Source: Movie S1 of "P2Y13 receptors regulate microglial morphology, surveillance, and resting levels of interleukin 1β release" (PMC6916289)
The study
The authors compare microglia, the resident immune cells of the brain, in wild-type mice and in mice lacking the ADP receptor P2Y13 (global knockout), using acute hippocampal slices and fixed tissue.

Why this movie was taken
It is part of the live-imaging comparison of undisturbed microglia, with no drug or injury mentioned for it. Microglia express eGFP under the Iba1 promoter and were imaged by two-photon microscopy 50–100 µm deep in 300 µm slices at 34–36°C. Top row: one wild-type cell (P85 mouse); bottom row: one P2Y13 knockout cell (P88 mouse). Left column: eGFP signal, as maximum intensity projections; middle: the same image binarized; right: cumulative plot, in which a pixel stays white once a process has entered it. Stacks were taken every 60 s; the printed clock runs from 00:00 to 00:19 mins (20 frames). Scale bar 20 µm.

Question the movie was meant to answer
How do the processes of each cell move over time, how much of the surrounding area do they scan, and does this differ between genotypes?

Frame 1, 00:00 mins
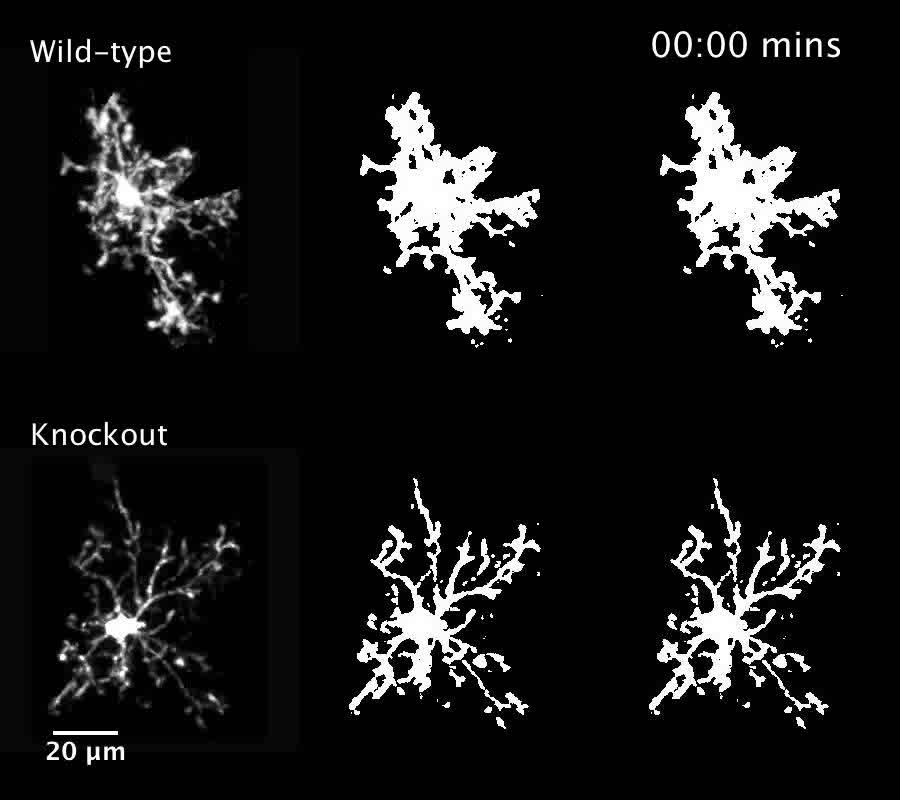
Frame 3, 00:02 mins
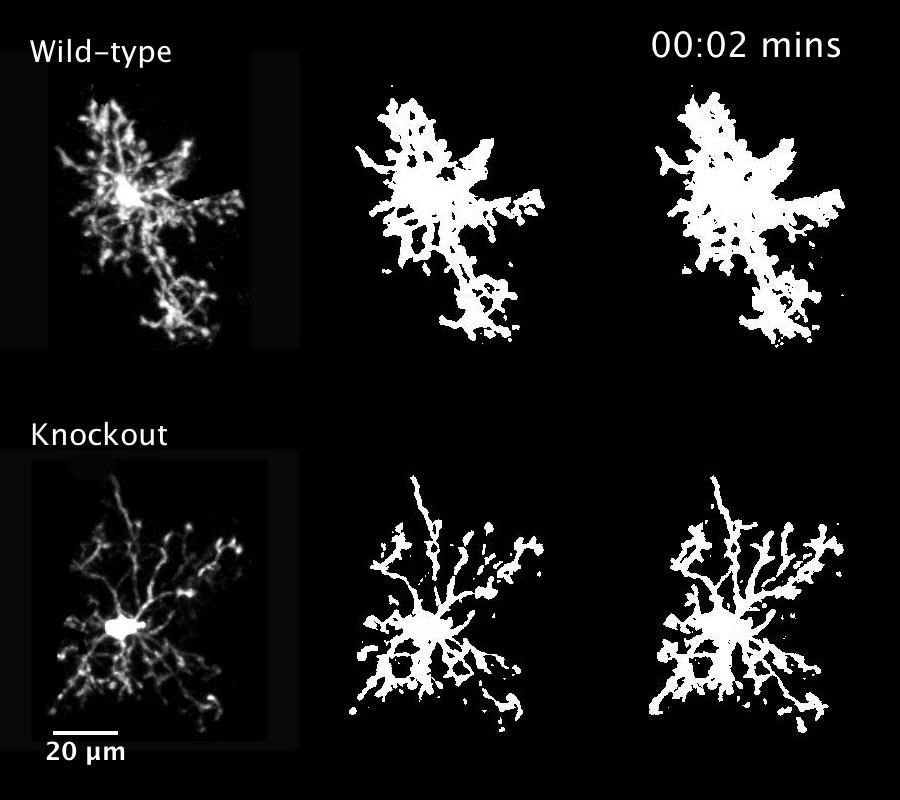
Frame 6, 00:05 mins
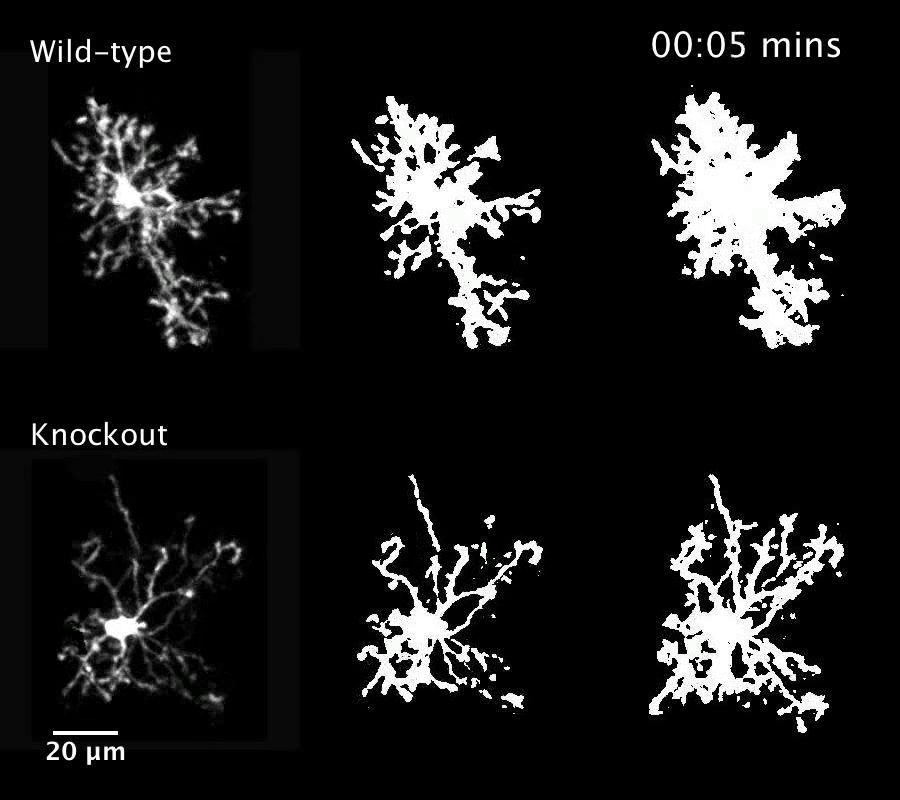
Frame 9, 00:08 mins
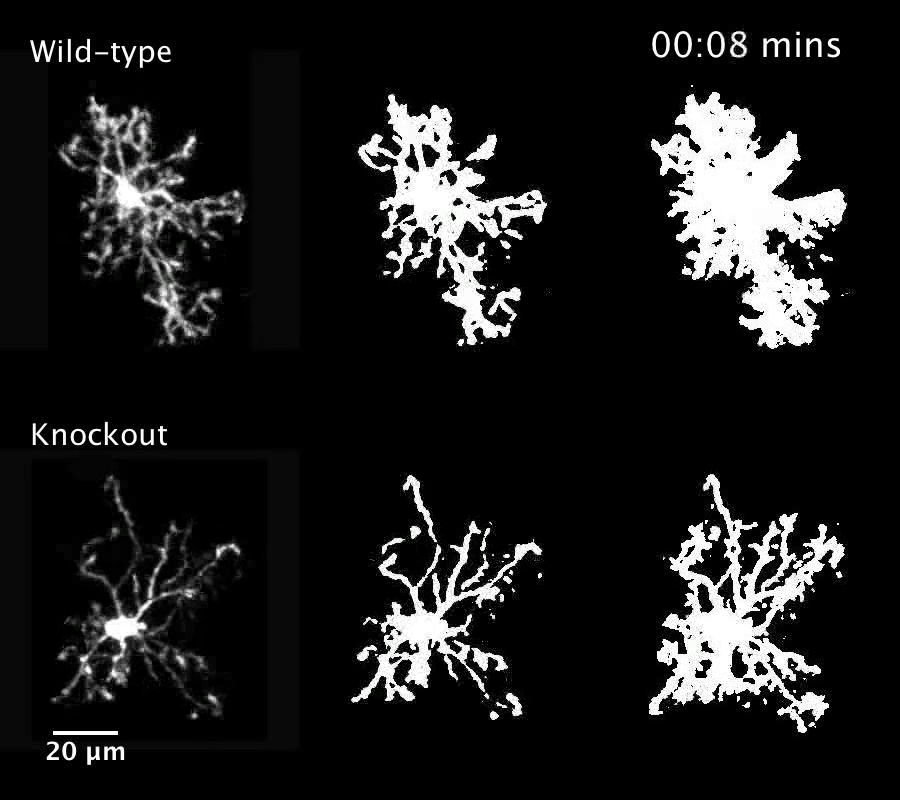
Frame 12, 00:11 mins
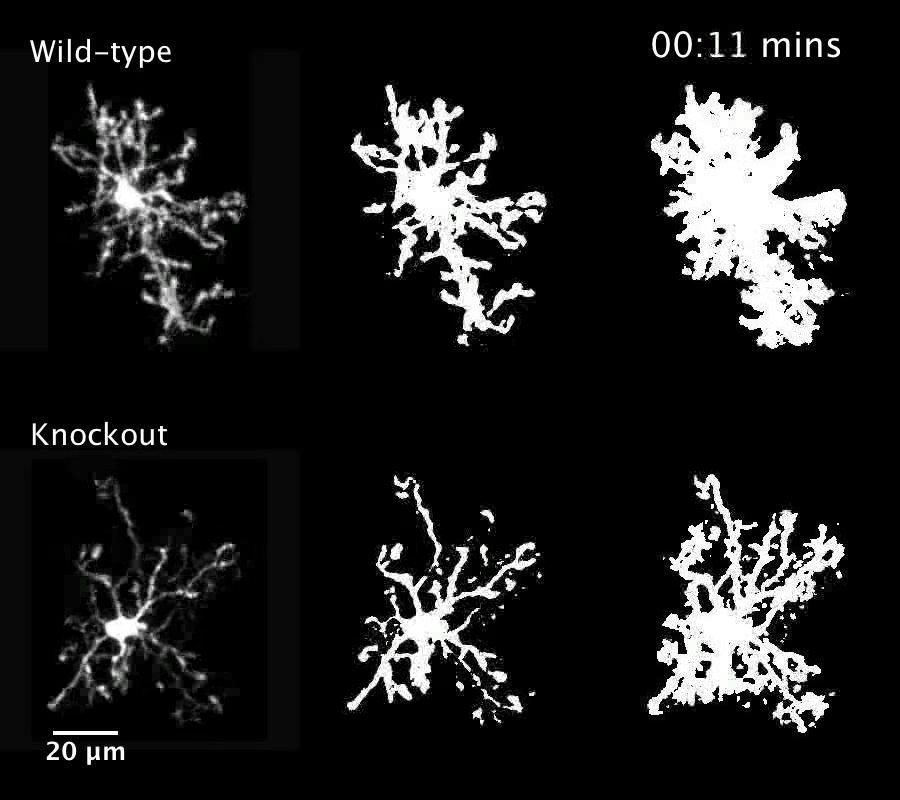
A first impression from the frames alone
A wild-type process grows to a spot already marked by a faint isolated speck, then stops there. The binary image shows a tiny isolated speck about 7 µm beyond the tuft in frames 1-2, and a fainter streak at nearly the same place in frames 8-10. At the start a tuft branch already points toward it. That branch withdraws and curls, then the outward branch regrows along almost the same line. By about frames 14-15 it reaches the speck's position, and its tip stays within about 2 µm of it to frame 20. Most other endings keep moving. The speck could be a neighbouring process, debris or an attractive site, which would make this aimed revisiting followed by capture. It could also be the dim tip of the cell's own fine filopodium, later thickened into a process. Either would be more than random scanning. Chance or a video artefact remains possible, because the speck is only a pixel or two in size.

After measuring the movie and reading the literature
Brain immune cell branch reaches a faint spot
In one normal microglial cell, one branch grows to where a very faint speck was seen about 14 minutes earlier and stays there, but the spot is dark just before the branch arrives and the tip is no steadier than the cell's other tips, so ordinary scanning, with the speck probably a dim piece of the cell's own process, explains it without attraction or capture.

What the speck was cannot be settled here: that needs the raw z-stack with its surroundings intact, a label for possible targets, and more cells. What follows rests on one tip and one speck in one wild-type cell.

Resting microglia continually extend and withdraw fine processes. The first reader saw a branch reach a place already marked by a tiny isolated speck and stay there, suggesting aimed revisiting and capture.

The geometry is largely right. In frames 1–2 a 2–4 pixel speck lies 5.5 µm beyond the tuft, with weak fluorescence above background (means 8.5 and 11.5 against 0–1). The branch hovers mostly 5–6 µm away until frame 10, extends, reaches the spot at frames 14–15 and remains within 2.1 µm.

Three measurements weaken the capture reading. The speck fades over frames 3–7, flashes at frame 8, and its later persistence is largely copied video data; at an apparent stream refresh in frame 13 the spot is dark with the tip still 1.9 µm short, although compression could hide a dim signal. The tip's stability is average, rank 14 of 36 free ends. And among points matched for distance and direction, 21–27% were reached later anyway, so a single arrival is unremarkable.

One measurement goes the other way. I first argued that the tip overshoots the speck, but it rests 0.5–1.3 µm from the brief frame 8–10 streak, so that argument is withdrawn.

Do specks predict arrival in general? With direction, distance and soma radius matched, and a lag of at least four frames, 7 of 9 speck sites in the wild-type cell were later covered (4.0 expected) and 16 of 32 in the knockout (8.8 expected). The enrichment is real in these two cells, but half or so of the knockout sites were not reached at that lag, and sites share branches. Inference: most specks are broken-up dim pieces of the cell's own arbor, which lie where it is already growing. Attractive objects would give the same statistic, and no connecting thread was resolved.

The speck and resting tip lie near the edge of a hand-selected region outside which data were erased. Fig 2a shows a rounded tip just inside the border, so truncation is unproven.

A stay of 6–7 minutes falls within reported synaptic contacts of 5–30 minutes. The paper shows the late branch in Fig 2a but does not discuss the event in the passages searched; Figs 1, 4, S2–S4 and Movie S2 do not show it.

Conclusion: ordinary surveillance passing over a threshold-level fragment. Attraction and capture are not supported, but not excluded.

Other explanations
1. Chance alignment alone, about 15%. For: with direction, distance and soma radius matched, 21–27% of control points for this very speck were reached later, so one such arrival is unremarkable; the branch already pointed that way. Against: the group enrichment above.

2. Attractive site with aimed return and capture, about 8%. For: 1 of 1 arrival, 7 frames within 2.1 µm, rest point beside the later streak, and enrichment at fragment sites. Against: no lasting signal before arrival, average stability, no target label, small earlier withdrawal.

3. Speck wholly a video artefact, about 7%. For: 2–4 px in size; codec copying accounts for frames 9–12. Against: signal in both panels in frames 1–2 and again at frame 8.

Not exclusive: the apparent stop partly reflects the selection border, about 20%. For: the tip is within about 0.5 µm of the box edge in frames 17–19, and data outside a hand-drawn region were erased. Against: Fig 2a shows a rounded tip about 1 µm inside the border; the region was meant to include all extensions.

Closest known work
Nearest: PMC5783715 (opened by passages), the same group's THIK-1 paper with the same pipeline; same: surveillance by extension and retraction in hippocampal slices; differs: no passage read concerns specks or return to one site.
PMC4717304 (review, opened by passages): contacts with synapses about once per hour, or 5–30 min long in developing visual cortex; same: a stay of 6–7 min is within that range; differs: targets labelled, other region and age.
PMC2970556 (opened by passages): microglia with labelled spines, multiple contacts over 1 h; differs as above.
PMC5015055 (abstract only): LTP prolongs microglia–spine contacts in hippocampus.
A paper on fine cAMP-regulated microglial filopodia is recalled, but the search did not return it: a lead only.
Left as new: nothing firm; only the weak within-movie enrichment of later outgrowth at fragment sites, in 2 cells.

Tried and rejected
"Tip overshoots the speck" as evidence against capture: withdrawn, because it rests 0.5–1.3 µm from the frame 8–10 streak. Thread from tuft to speck: not resolved. Persistence over frames 9–12: stale codec data. Unusually still tip: rejected (rank 19 of 47; 14 of 36). Stop caused wholly by the border: weakened by Fig 2a. First enrichment test (0.76 vs 0.13): inflated by repeats and unreachable points; replaced by unique sites in the hull, then matched for direction and soma radius, which left the effect in place, so direction bias does not explain it.

